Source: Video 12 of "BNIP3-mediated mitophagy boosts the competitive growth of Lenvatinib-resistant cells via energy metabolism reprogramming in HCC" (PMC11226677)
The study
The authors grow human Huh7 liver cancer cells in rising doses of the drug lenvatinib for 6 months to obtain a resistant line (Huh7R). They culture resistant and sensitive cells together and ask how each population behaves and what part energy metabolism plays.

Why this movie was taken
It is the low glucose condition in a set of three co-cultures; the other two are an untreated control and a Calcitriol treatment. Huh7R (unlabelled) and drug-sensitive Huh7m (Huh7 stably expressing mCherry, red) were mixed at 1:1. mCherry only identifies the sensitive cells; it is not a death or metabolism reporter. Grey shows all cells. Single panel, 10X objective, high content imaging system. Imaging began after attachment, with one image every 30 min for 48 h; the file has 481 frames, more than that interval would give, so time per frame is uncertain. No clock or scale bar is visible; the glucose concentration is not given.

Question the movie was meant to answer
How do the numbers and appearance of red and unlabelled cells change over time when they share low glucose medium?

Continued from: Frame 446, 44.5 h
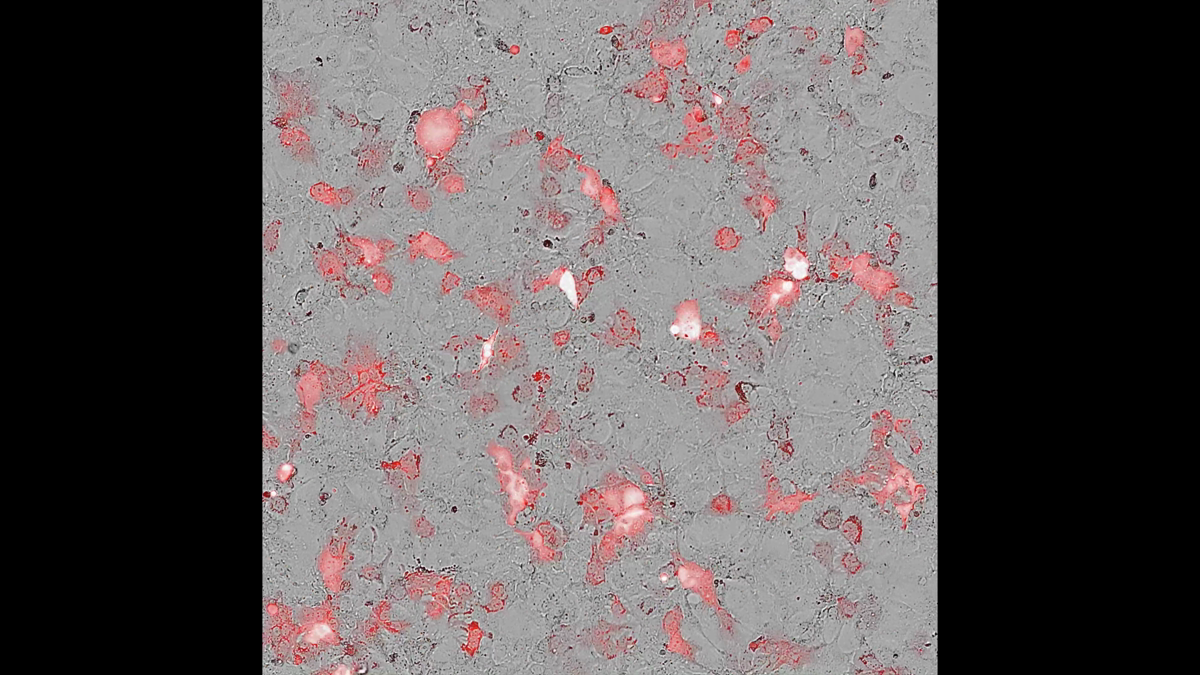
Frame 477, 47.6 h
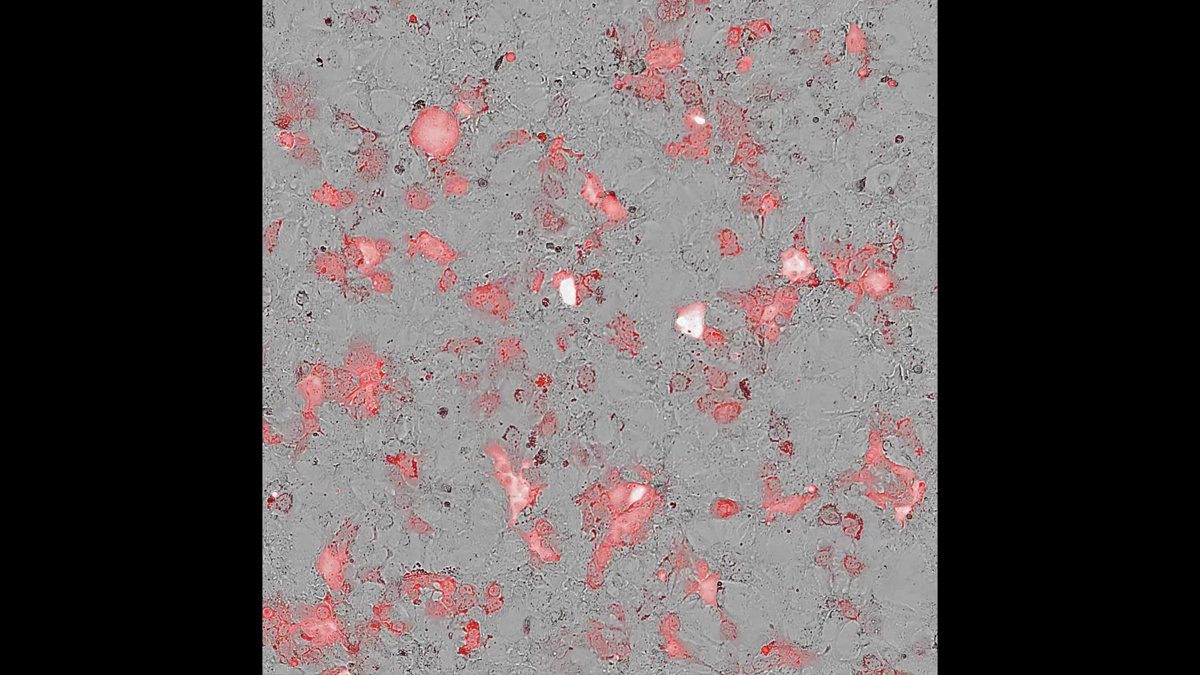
By the end, both lineages keep an attached population able to remodel its anchorage, so about two days in low glucose hasn't stopped motility or adhesion in every sensitive cell. At right, the brilliant lobed Huh7m cell dims from 45.5 h and becomes an angular body with short points by 47.6 h, while its lower neighbour spreads into a broad granular patch. Both look like partial re-spreading, so I leaned too far toward death for the lobed one at 44.5 h.

Others fail or contract. The Huh7m spindle left of centre holds until 46.6 h and is gone by 47.1 h, probably detached. The dark cell below the brilliant cell loses its tail and compacts. In the arched pair above centre, two Huh7m bodies draw apart, by retraction or late division.

The thin, mostly unlabelled sheet, probably Huh7R, persists. That fits Huh7R tolerating these conditions, but without tracked counts or the control co-culture, neither a competitive advantage nor a glucose effect is shown.

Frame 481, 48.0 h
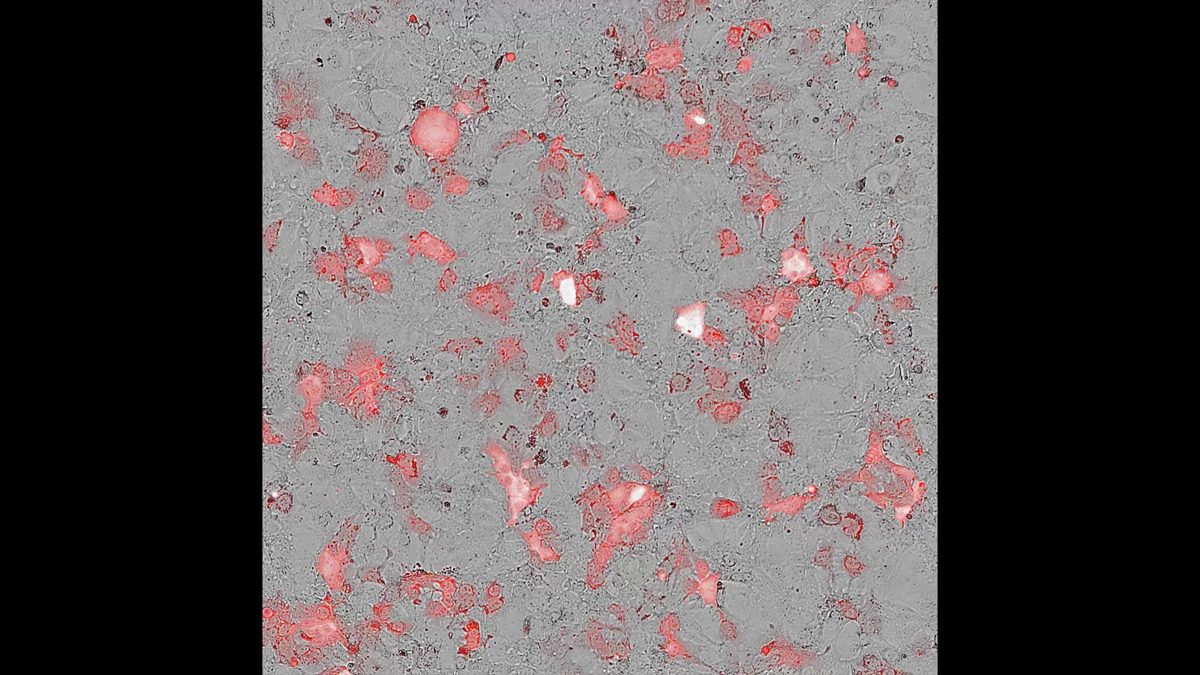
Neither lineage visibly changes in this last interval. The angular Huh7m cell at right keeps its short points, the compact dark cell below the brilliant one neither breaks up nor re-spreads, and the thin, mostly unlabelled sheet holds its contacts. Even loose bodies and debris stay put, so these frames probably repeat a single image, as at the start. The stillness therefore isn't evidence that motility has stopped or energy has run out, and the partial re-spreading at right stays unresolved.

The endpoint is a mixed culture: many Huh7m cells remain attached and spread, some are contracted or granular, and flat unlabelled cells, probably Huh7R, fill much of the ground between them. Huh7m cells cover about 20% of the field, against 11% at the start, in about 100 separate patches instead of 170, so they have spread and merged, not lost ground. Area isn't number: thin unlabelled cells and dim Huh7m cells are hard to count by eye, so the ratio of cells still needs tracked counts.

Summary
Two lineages of one liver cancer attach, divide and compete for substrate in shared low glucose. By 6.5 h both have spread, and Huh7m mitoses, with probable Huh7R mitoses, follow through about 19 h, so the supply of ATP and precursors still supports rounding, cleavage and re-adhesion. Death runs alongside: an unlabelled cell fragments at about 13 h, and Huh7m cells contract or detach from about 17 h. Many Huh7m cells become starlike. One rounds and divides at 15.3–16.1 h, so that shape doesn't rule out mitosis, but its daughters contract and are lost by 19.6 h.

At about 21.6 h arms disappear and both populations flatten between two successive images. The untreated co-culture shows the same break at the same time, so a recording gap or plate handling is likely and the flattening isn't a glucose response. Hours after it may not count continuously from the start. Thereafter a thin, mostly unlabelled sheet closes the open ground by about 32.5 h. Huh7m cells persist within it as islands and single cells; some still round and re-spread after 40 h, others shrink or are shed. At 48.0 h the culture is still mixed.

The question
Partly. Huh7m cells go from about 170 separate mCherry patches to about 100, but their covered area rises from 11% to 16% of the field before the break and from 18% to 20% after it. Their share of cell-covered ground, estimated from texture, doesn't fall (about 15% to 21%). The fewer, larger patches therefore reflect spreading, growth and merging more than disappearance, while unlabelled cells go from separate cells and small islands to a nearly continuous sheet. In the untreated co-culture, mCherry area peaks near 14% and falls to 12% before the break, then falls from about 18.5% to 17% after it. Huh7m thus keeps its ground better in low glucose than in the control, in one field each. mCherry brightness, display scaling and cell flattening also affect area, and cells weren't counted, so neither cell ratios nor a glucose effect on survival is established.

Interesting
1. The large Huh7m cell at upper left is present throughout without a visible division, and its area roughly triples. More than one nucleus-like outline is visible by 15 h. It could be polyploid, a product of fusion or failed cytokinesis, or senescent. Confidence is moderate for persistence and growth, low for cause. DNA content, EdU uptake and senescence-associated β-galactosidase would test this.

2. Huh7m area keeps rising here, as it does when Huh7m is mixed with ordinary Huh7, whereas after the break it falls in both untreated Huh7R co-cultures. Scarce glucose may blunt an advantage of Huh7R; other lenvatinib-resistant Huh7 cells consume more glucose and are more glycolytic than their parents [PMC12743142]. Confidence is low. Nuclear counts of both lineages over replicate wells, a glucose titration and each line alone would test it.

3. Huh7m cells go from scattered to clustered, as mean patch area nearly triples. Clonal growth, preferential adhesion to their own kind or loss of isolated cells could each do this. Confidence is moderate for the pattern, low for the mechanism. Nuclear-labelled lineage tracking with a death reporter, Huh7m monocultures and E-cadherin blockade would distinguish them.

